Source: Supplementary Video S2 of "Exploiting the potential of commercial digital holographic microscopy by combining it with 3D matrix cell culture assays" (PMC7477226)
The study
The authors test whether a commercial digital holographic microscope (HoloMonitor M4) and its software can image and measure living cultured cells in different extracellular environments, including Matrigel, a basement-membrane-like extracellular matrix gel.

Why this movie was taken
It is one of three matched movies of U2OS cells, on an uncoated surface, in 1% Matrigel, or embedded in 50% Matrigel. This one is the 1% Matrigel condition; at this dilution Matrigel coats the dish rather than forming a 3D meshwork. Cells were seeded with 1% Matrigel, left about 1 h to attach, washed, and given medium with 1% Matrigel. Imaging is label-free: there is no fluorescent marker. It is a single-panel 2D view; colour (black-cyan-yellow-white) reports optical thickness, with the bar running from 0 to 11 µm. Objective 20×, image field about 500 × 500 µm, one image every 15 min for about 16 h; no clock is printed.

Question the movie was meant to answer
What are the shape, thickness, movement and number of U2OS cells over time in 1% Matrigel, for comparison with the other two conditions?

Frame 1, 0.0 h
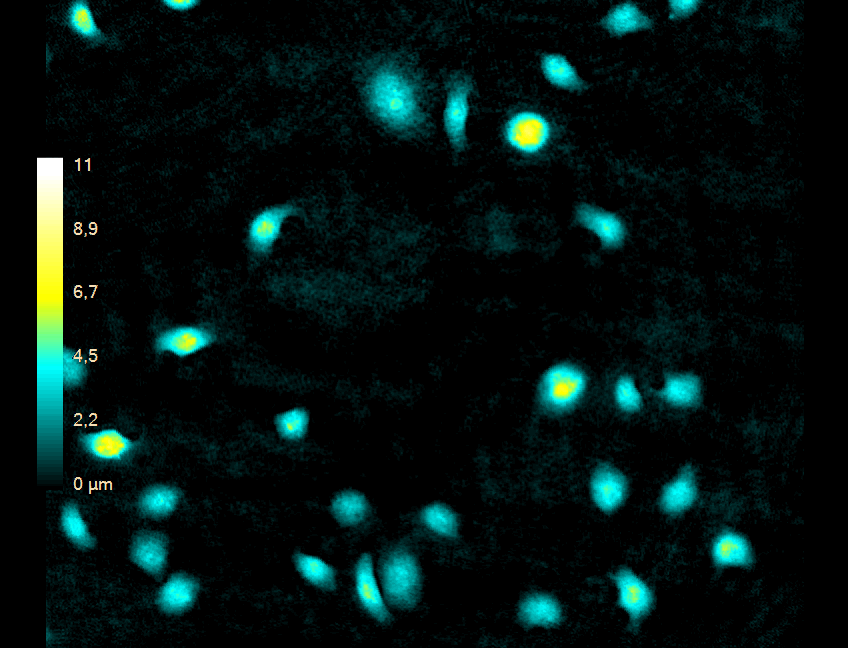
U2OS cells are human osteosarcoma cells that grow attached to a surface. Their integrins grip matrix proteins, actin polymerisation pushes out thin lamellae, and actomyosin contraction pulls the body forward and the rear in. Here the dish carries a thin coat of Matrigel, rich in laminin and collagen IV, so cells have ligand beneath them but no gel to confine them. The label-free signal is optical phase delay, which depends on cell height and on how dense the contents are, so it is usually highest over the cell body. The experiment asks how these cells shape themselves, move and multiply on this coat over 16 h.

About thirty cells are present, mostly single and well spaced, with much free surface around them. Most have attached and begun to flatten, with bodies around 3–5 µm thick. Several are already polarised, crescent-shaped or drawn out to a tapered end, which suggests adhesion and traction are under way, though one frame cannot show movement. Very thin lamellae may be lost in the background, so true spread area could be larger. A few cells are thicker, above about 6.5 µm; the round one near the top is either rounded for mitosis or not yet spread, and later frames should tell which.

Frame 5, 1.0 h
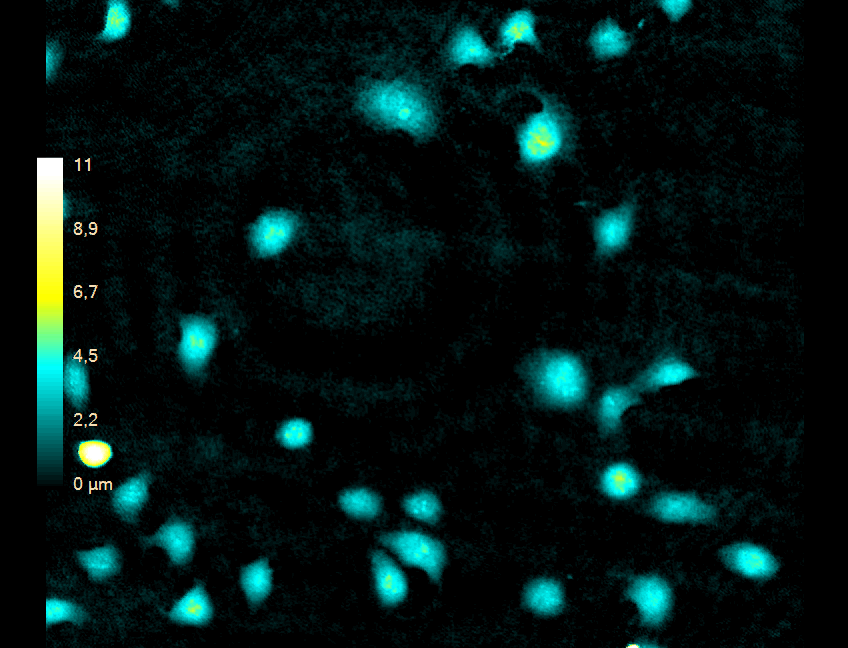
The cells are now crawling actively, so the thin Matrigel coat gives them both grip and freedom to turn. Two cells near the top each travel roughly 40 µm and end up side by side, while others mostly turn on the spot. One cell on the left swaps its long axis several times with little net travel and briefly leaves a thin strand behind, probably a retraction fibre; this fits lamellae competing before one front wins.

Several thick bodies thin out as their cells spread, which probably reflects new adhesions pulling cytoplasm outward. The round cell near the top is among them: it thins slowly without dividing and sends out a thin curved process, so late spreading now fits better than mitosis.

The cell by the left edge does the reverse. It flattens for 45 min, then rounds up within one 15 min step to about 9–11 µm. That abrupt rounding suggests mitotic entry, with adhesions dismantled and cortical tension rising, but detachment or death is possible until it divides.

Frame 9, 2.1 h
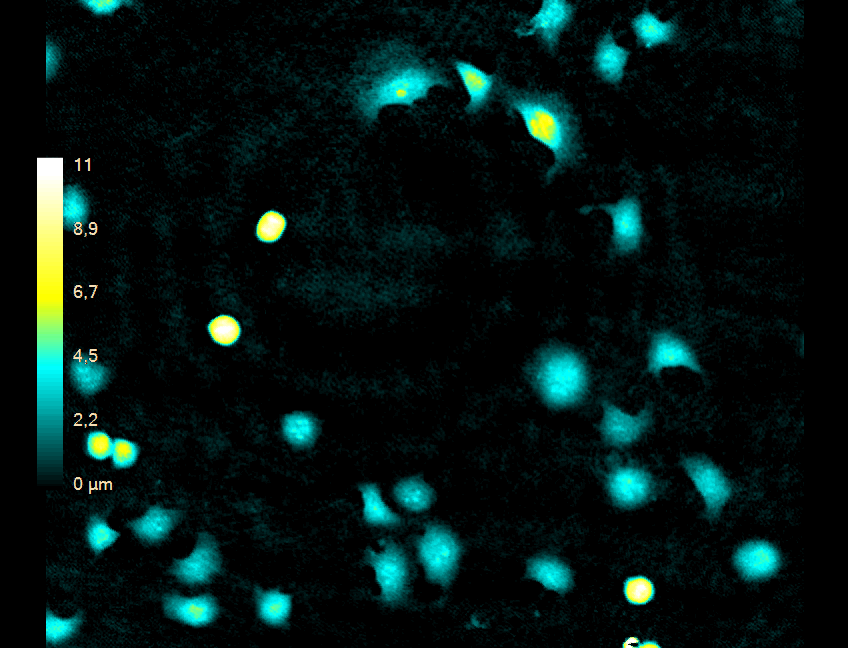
The cell by the left edge completes mitosis, which settles the earlier uncertainty. It stays round for about 45 min after rounding, then appears as two compact daughters between 1.6 and 1.8 h. By 2.1 h both are thinner and slightly broader, so they are probably beginning to re-adhere and spread.

Three more cells now round up, each within a single 15 min step, to about 8–11 µm: two in the left half by 1.8 h and one near the bottom right by 2.1 h. One was a migrating crescent that leaves a thin tail and a small patch behind, gone by 2.1 h. This is what expected retraction fibres would look like as adhesions let go and the cortex stiffens. The precedent makes mitotic entry likely, but none has divided yet.

Elsewhere the cells keep crawling, and two joined by a thin bridge at the right separate. The thick cell near the top did not keep thinning as noted; it is now over 6 µm thick and drawn out at both ends, more like polarisation than simple spreading.

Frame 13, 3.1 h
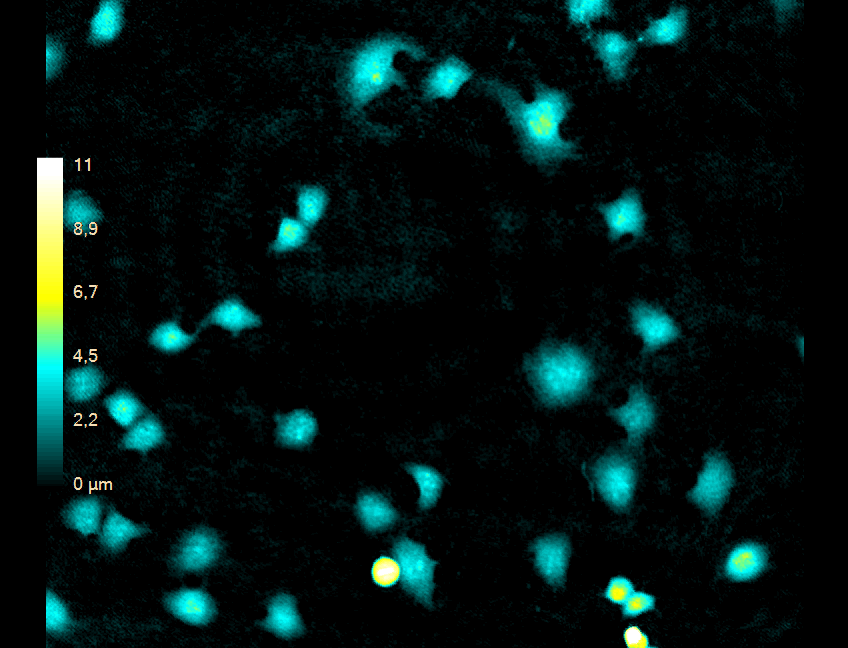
All three cells left rounded in the last note divide, so they were indeed mitotic. The two in the left half split between 2.1 and 2.4 h, the upper already slightly oval beforehand, as in anaphase elongation. The one near the bottom right follows between 2.6 and 2.9 h.

The daughters re-spread quickly: the upper pair is already down to about 4 µm at 2.4 h, and the lower pair falls from about 7 to 4 µm in one 15 min step. Cortical tension is probably relaxing while integrins re-engage the Matrigel coat. The lower daughters then move apart until only a thin strand joins them, probably a stretched intercellular bridge whose abscission their opposing traction may assist. The upper and left-edge pairs stay in contact.

Another cell, in the lower middle, rounds up beside its neighbour by 2.9 h and has not divided. The thick cell near the top thins to about 5 µm as it extends broad lamellae, so spreading resumes after its polarised phase.

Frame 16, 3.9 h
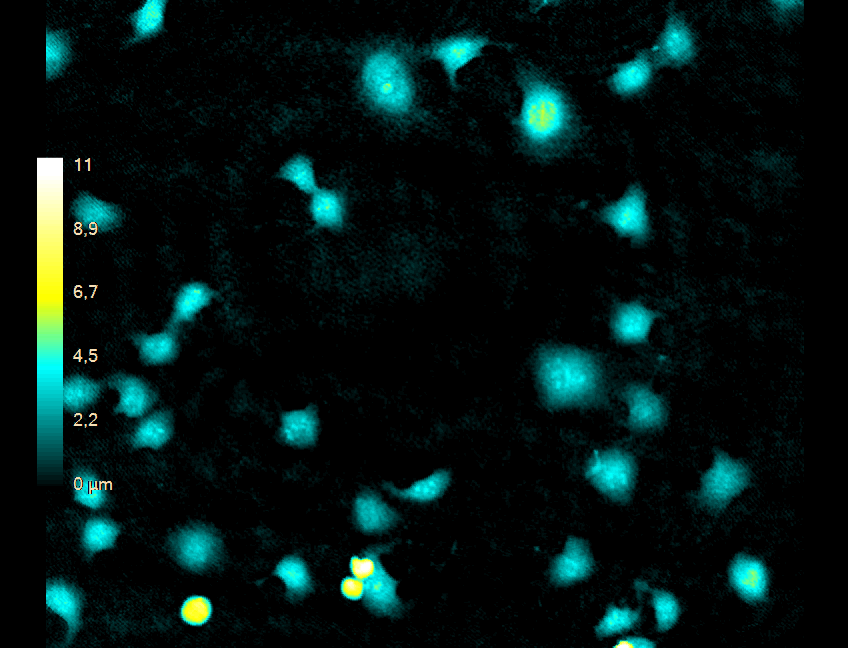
The lower-middle cell confirms its mitosis: it stays round through 3.7 h, at least 45 min after rounding, then appears by 3.9 h as two compact daughters still about 8–11 µm thick. They have probably just finished furrowing and have not yet re-spread. In the same last step, a flat cell in the lower left rounds to about 7–8 µm, making it the next likely mitosis, not yet proven by division.

The bottom-right daughters flatten from about 7 to 4 µm by 3.4 h, then separate and send out thin, irregular processes as they regain traction. Sisters do not simply part, though. The strand between the lower-left pair is gone by 3.4 h, possibly through abscission, yet the two converge and touch again by 3.9 h. The upper pair pivots around its contact.

The thick cell near the top pulls in its broad lamellae and becomes oval at about 5–6 µm, so its spreading was not sustained; cycles of protrusion and retraction fit better.

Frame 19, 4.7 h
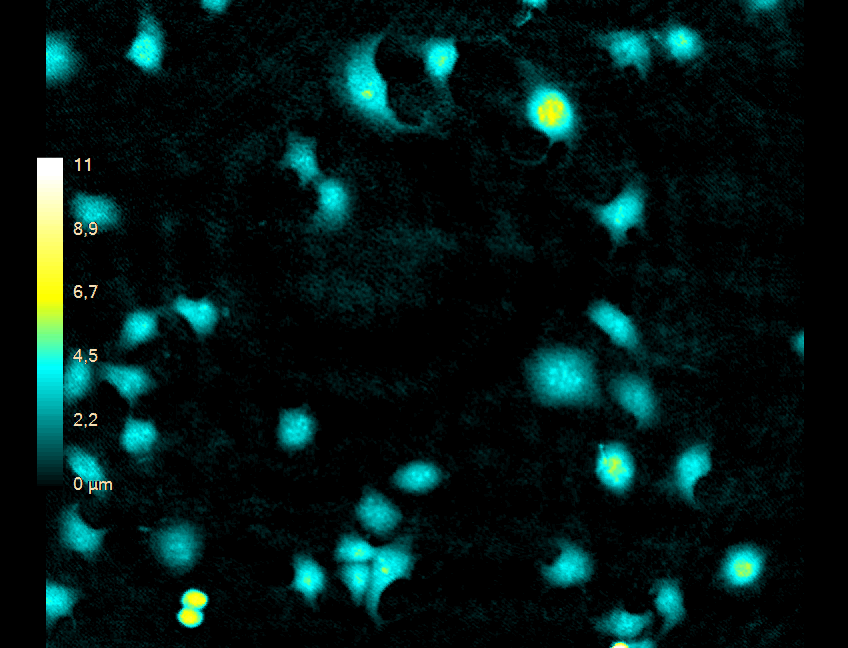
The lower-left cell confirms its mitosis: it is still a single sphere at 4.2 h, then appears as two touching daughters by 4.5 h. At 4.7 h they remain compact and roughly 7–8 µm thick, so cytokinesis has probably just finished and the cortex has not yet relaxed. No new cell rounds up.

The lower-middle daughters show what follows. They stay spherical through 4.2 h, then flatten to about 4–6 µm in one step and about 4 µm by 4.7 h, fitting themselves against their neighbour in a tight cluster. Re-spreading therefore starts after a delay but is then fast, probably as tension falls and adhesions re-form.

Near the top, a broad oval cell becomes a crescent, its inward-curved edge drawn between thin arms. Contractile actin bundles pulling between anchored points would produce this shape. The thick cell nearby forms a similar concave edge at 4.2 h, then becomes oval again, about 6–7 µm thick with thin strands trailing; its protrusion–retraction cycling continues without division.

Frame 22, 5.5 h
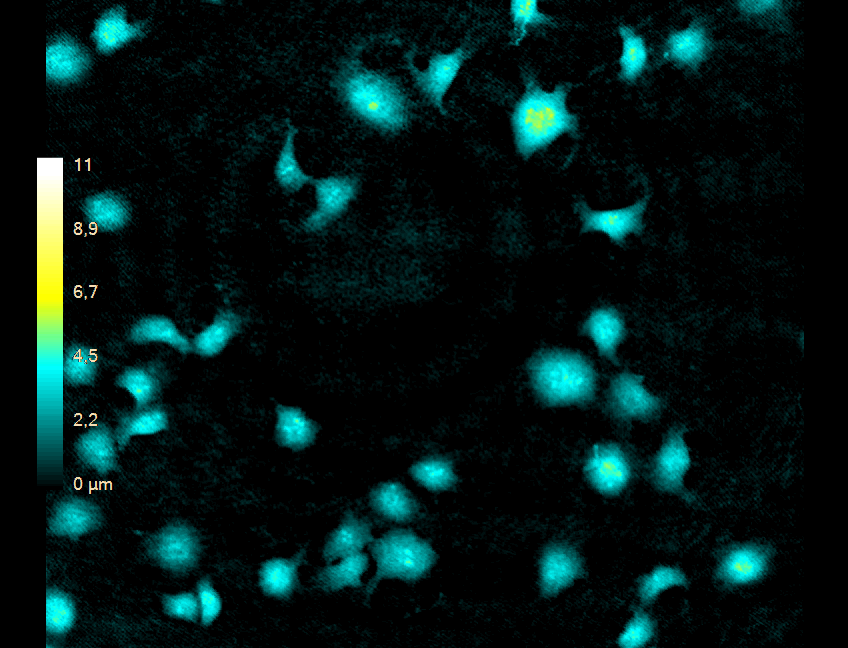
The newest sisters, in the lower left, return to the attached state. They thin from about 7–8 µm to roughly 4–5 µm by 5.2 h, while their axis swings through about a right angle. By 5.5 h they are flattened against each other, one stretched along the contact. Uneven new adhesions on the Matrigel coat probably pull the pair around. No cell within the field clearly rounds up or divides, so this interval is mainly crawling and reshaping.

The concave edges look temporary. The broad crescent near the top fills its inner curve with thin cytoplasm by 5.2 h and is oval by 5.5 h. An isolated cell left of centre forms and loses a notch within 45 min, and the branched cell at the right moves its concavity from one side to the other. Contractile arcs giving way to renewed protrusion would explain this. The thick cell near the top keeps cycling, now angular and about 5–6 µm thick. Cells on the left meet neighbours without stable clustering yet evident.

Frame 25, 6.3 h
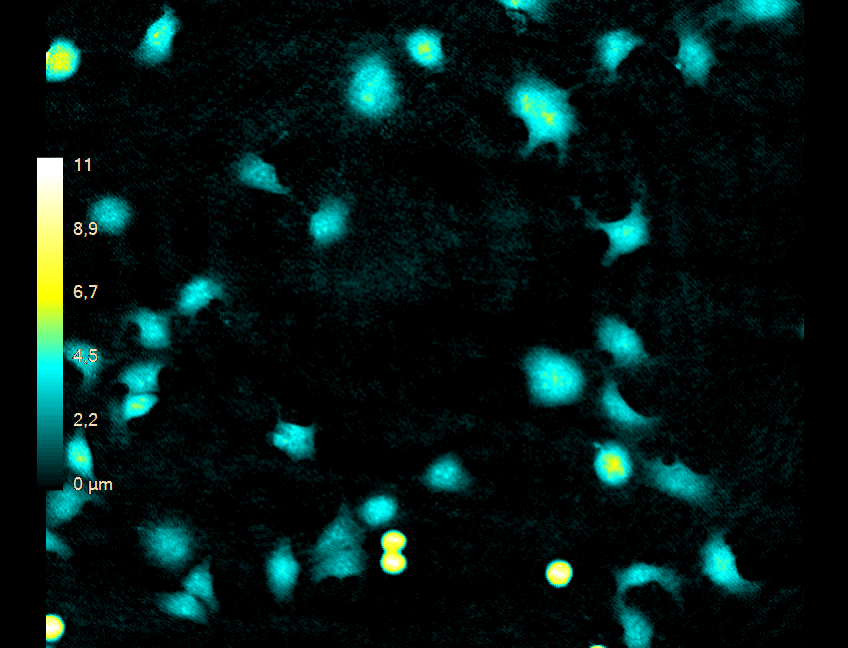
Mitosis resumes after the last interval's lull. The broad cell beside the lower-middle sisters rounds up by 5.8 h, still pointed toward a thin curved remnant, probably retraction fibres, that is gone by 6.0 h. By 6.3 h it has become two touching daughters, still about 8–11 µm thick, so the furrow has just closed in and re-spreading has not begun. From rounding to division takes at most 45 min, as quick as the fastest earlier cells.

More divisions are probably coming. A flat cell in the lower right rounds within one step by 6.0 h, and another at the bottom-left corner has been round since 5.8 h. The cell at the upper left edge thickens to about 7 µm at 6.3 h, which may be early rounding.

The lower-middle sisters close the gap between them and thin to about 3 µm, holding together as their neighbour detaches. On the left, two cells meet by 5.8 h and keep a straight shared border through 6.3 h, so some contacts now persist for at least half an hour.

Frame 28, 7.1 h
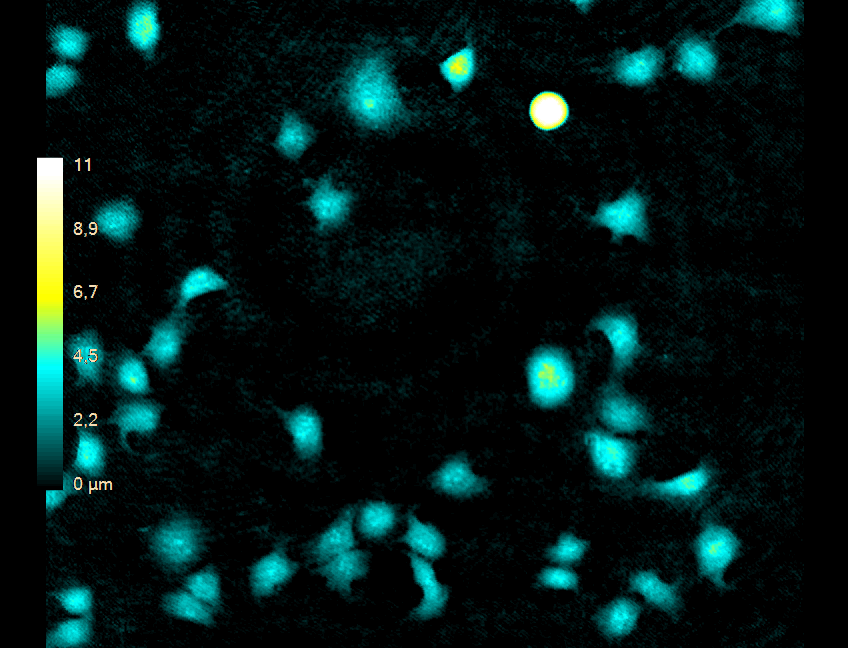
All three mitoses expected from the last note are completed, in quick succession: the bottom-left corner cell divides by 6.6 h, and the lower-right and upper-left-edge cells by 6.8 h. The last confirms that its thickening was early rounding. The upper-left daughters then fall from about 7–9 to 4 µm in one 15 min step. The lower-middle daughters re-spread unequally, the upper one thinning first at 6.6 h, and both are flat by 6.8 h, so sisters probably re-form adhesions independently.

The thick cell near the top, which has cycled between protrusion and retraction since the start, now rounds up. It draws in its body by 6.6 h, leaving thin strands that are probably retraction fibres, and by 6.8 h is a sphere above 11 µm. The sphere is about 22 µm across, against about 15 µm for most other rounded cells, or roughly three times the volume. It may therefore be polyploid, though this movie cannot measure DNA; division is awaited.

On the left, the pair with the straight border parts by 6.8 h, so that contact was temporary.

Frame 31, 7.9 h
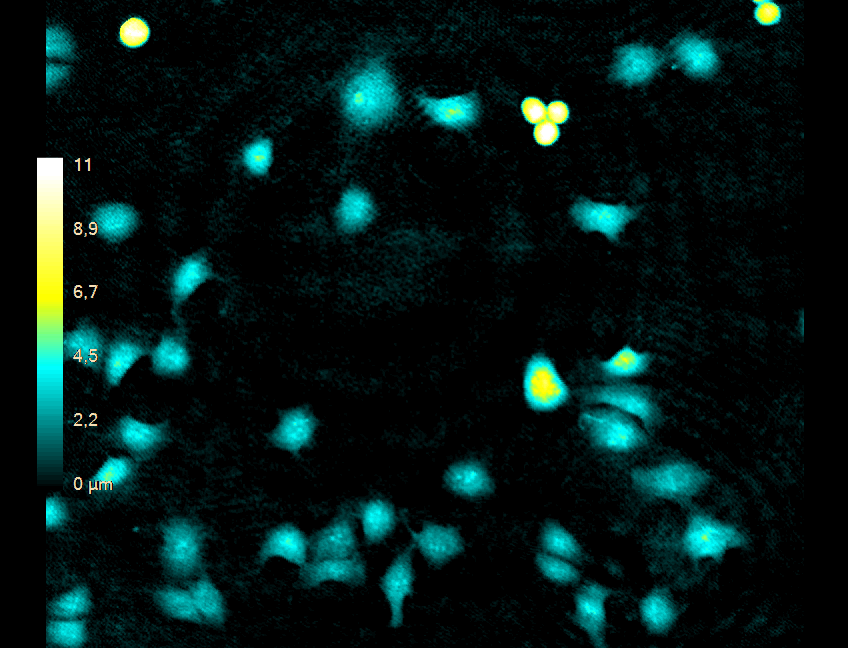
The unusually large rounded cell, the thick cell near the top until now, divides three ways, so its mitosis was probably built on a multipolar spindle. It stays a single sphere above 11 µm through 7.6 h, then by 7.9 h is three touching, similarly sized daughters. Extra centrosomes can set up three poles, and furrows then form between them. This strengthens the earlier suspicion of polyploidy, though neither spindle nor DNA is visible. In other cells, such divisions share out chromosomes almost at random (PMC2289843) and leave daughters less viable (PMC6422193), so their re-spreading will be informative.

Mitosis continues elsewhere. The top-right cell gives up its long tail and rounds by 7.3 h; by 7.9 h a smaller sphere touches a fragment at the field edge, so it has probably divided. The upper-left cell rounds in the last step, a likely next mitosis. The thick cell right of centre reaches about 8 µm but remains angular, so it may only be contracting.

Daughters at the upper-left edge and lower right spread against their sisters. Beside the three daughters, a smaller cell elongates and thins from about 7 to 5–6 µm as it crawls.

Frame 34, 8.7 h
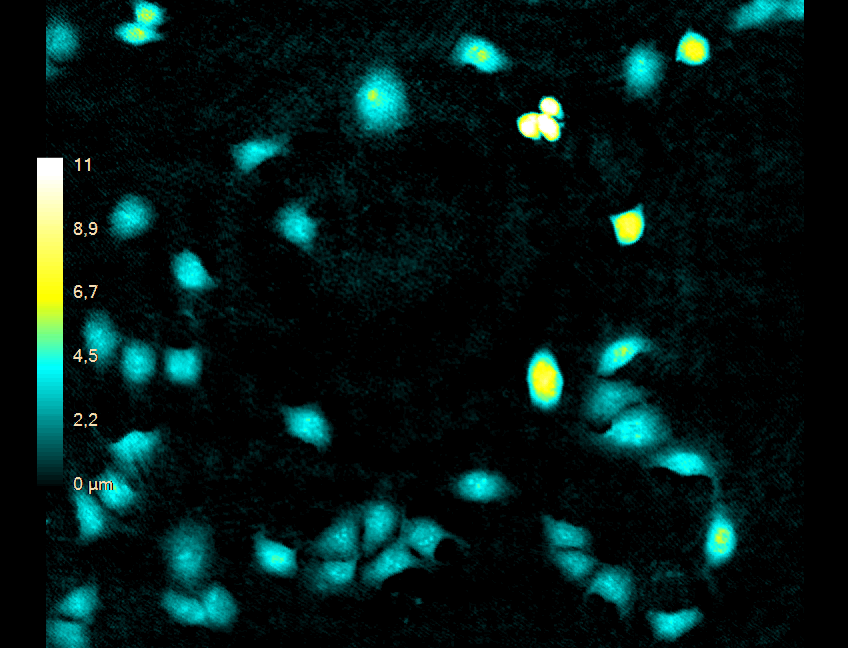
The three daughters of the multipolar division fail to re-spread on the usual schedule. They remain rounded and above about 11 µm for at least 45 min after first appearing, shifting against one another and gaining only small irregular edge projections by 8.7 h. The upper-left cell provides a contrast: it divides by 8.4 h, and its daughters thin from about 7–8 to 4–6 µm in the next step. Persistent cortical tension or poor adhesion in abnormal daughters could explain the delay. Their borders blur at times, but fusion is not established.

The top-right sisters are now flat and elongated at the field edge, supporting division there. Two further cells, one of the top-right pair and the branched cell below it, contract abruptly to about 7–8 µm in the last step, so mitotic entry is likely. The thick cell right of centre stays oval and does not become spherical, which fits sustained contraction better.

Crawling gathers the lower-middle cells into a tighter group. The smaller cell beside the three daughters travels about 40 µm, moving past them without joining them.

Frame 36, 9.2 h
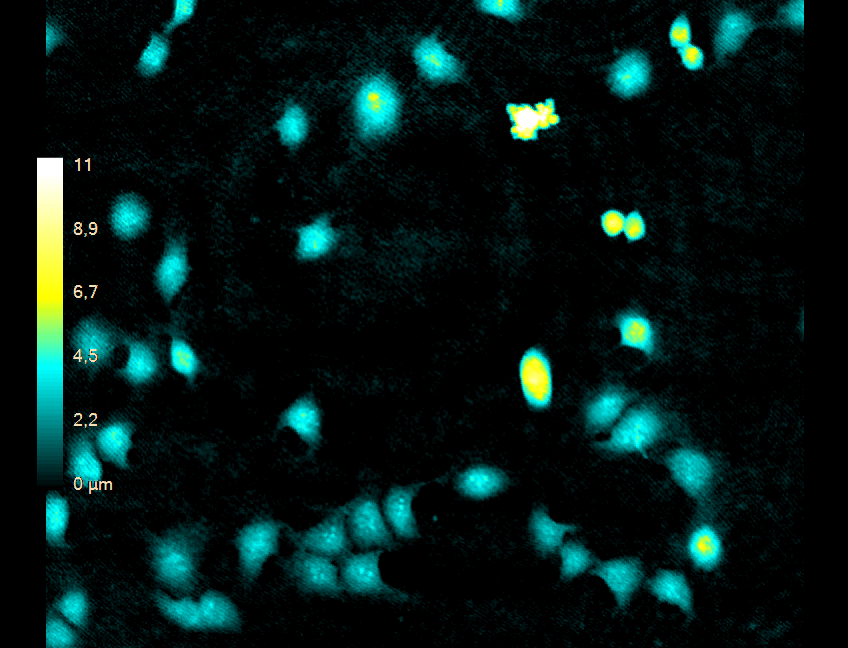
The three daughters of the multipolar division now look as if they are dying. By 8.9 h their smooth outlines run into one lobed mass, and by 9.2 h this is a ragged cluster of small knobs around a core still above about 11 µm. Blebbing driven by actomyosin contraction, as in apoptosis, would produce this after a faulty chromosome split. Fusion with vigorous blebbing remains possible, since no death marker is present.

The two cells that contracted in the last note complete normal mitoses: both are spheres at 8.9 h and paired daughters of about 7–8 µm at 9.2 h. Bipolar division therefore proceeds normally nearby, so the fault probably lies in the abnormal cell.

The upper-left sisters flatten to about 4 µm by 8.9 h, then pull apart, joined by a narrow neck. At the left, one member of a touching trio slips away, while a cell in the upper left stretches, then draws in its rear and advances roughly 30 µm. The thick oval cell right of centre still neither rounds nor divides.

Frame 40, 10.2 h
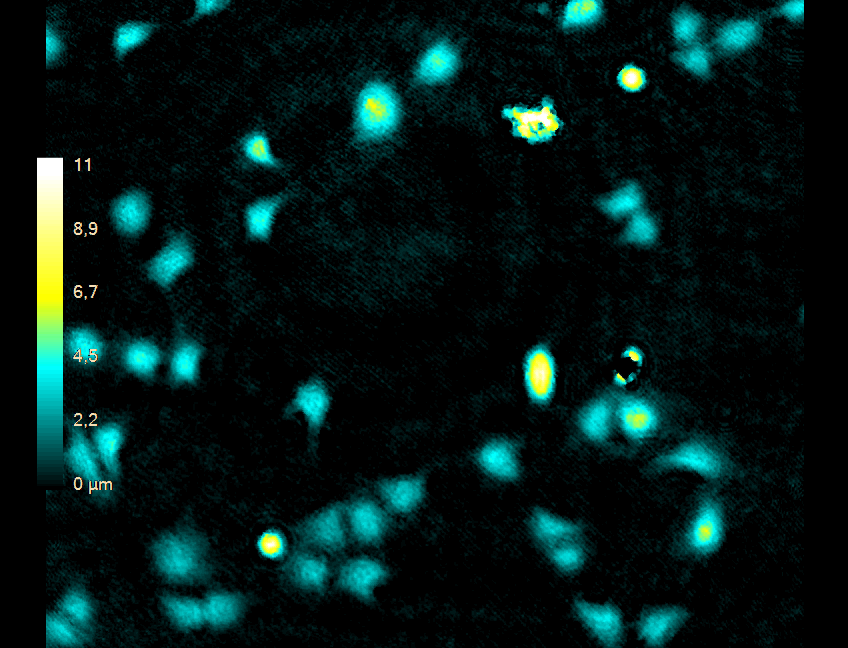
Two new bipolar sister pairs re-attach while three more cells round up. Both pairs at the right thin from about 7–8 to 4–5 µm by 9.4 h and stay beside each other, so recovery from normal division remains quick. A cell right of centre rounds by 9.4 h, one near the top right by 9.7 h and one beside the lower-middle cluster by 10.2 h, all probably entering mitosis. The first is due to divide, but its hollow look is probably a failed thickness calculation, so division is unproven.

The abnormal daughters keep changing their knobs for another hour without spreading. Sustained blebbing makes death more likely, though not certain.

At the left, one cell crawls roughly 35 µm, with a concave rear edge by 10.0 h and then a trailing tail. Its upper neighbour sends a thin lamella ahead by 9.7 h; the body follows and contracts to about 6 µm, consistent with protrusion then actomyosin pull. The thick oval cell narrows and thickens to about 9 µm, still undivided.

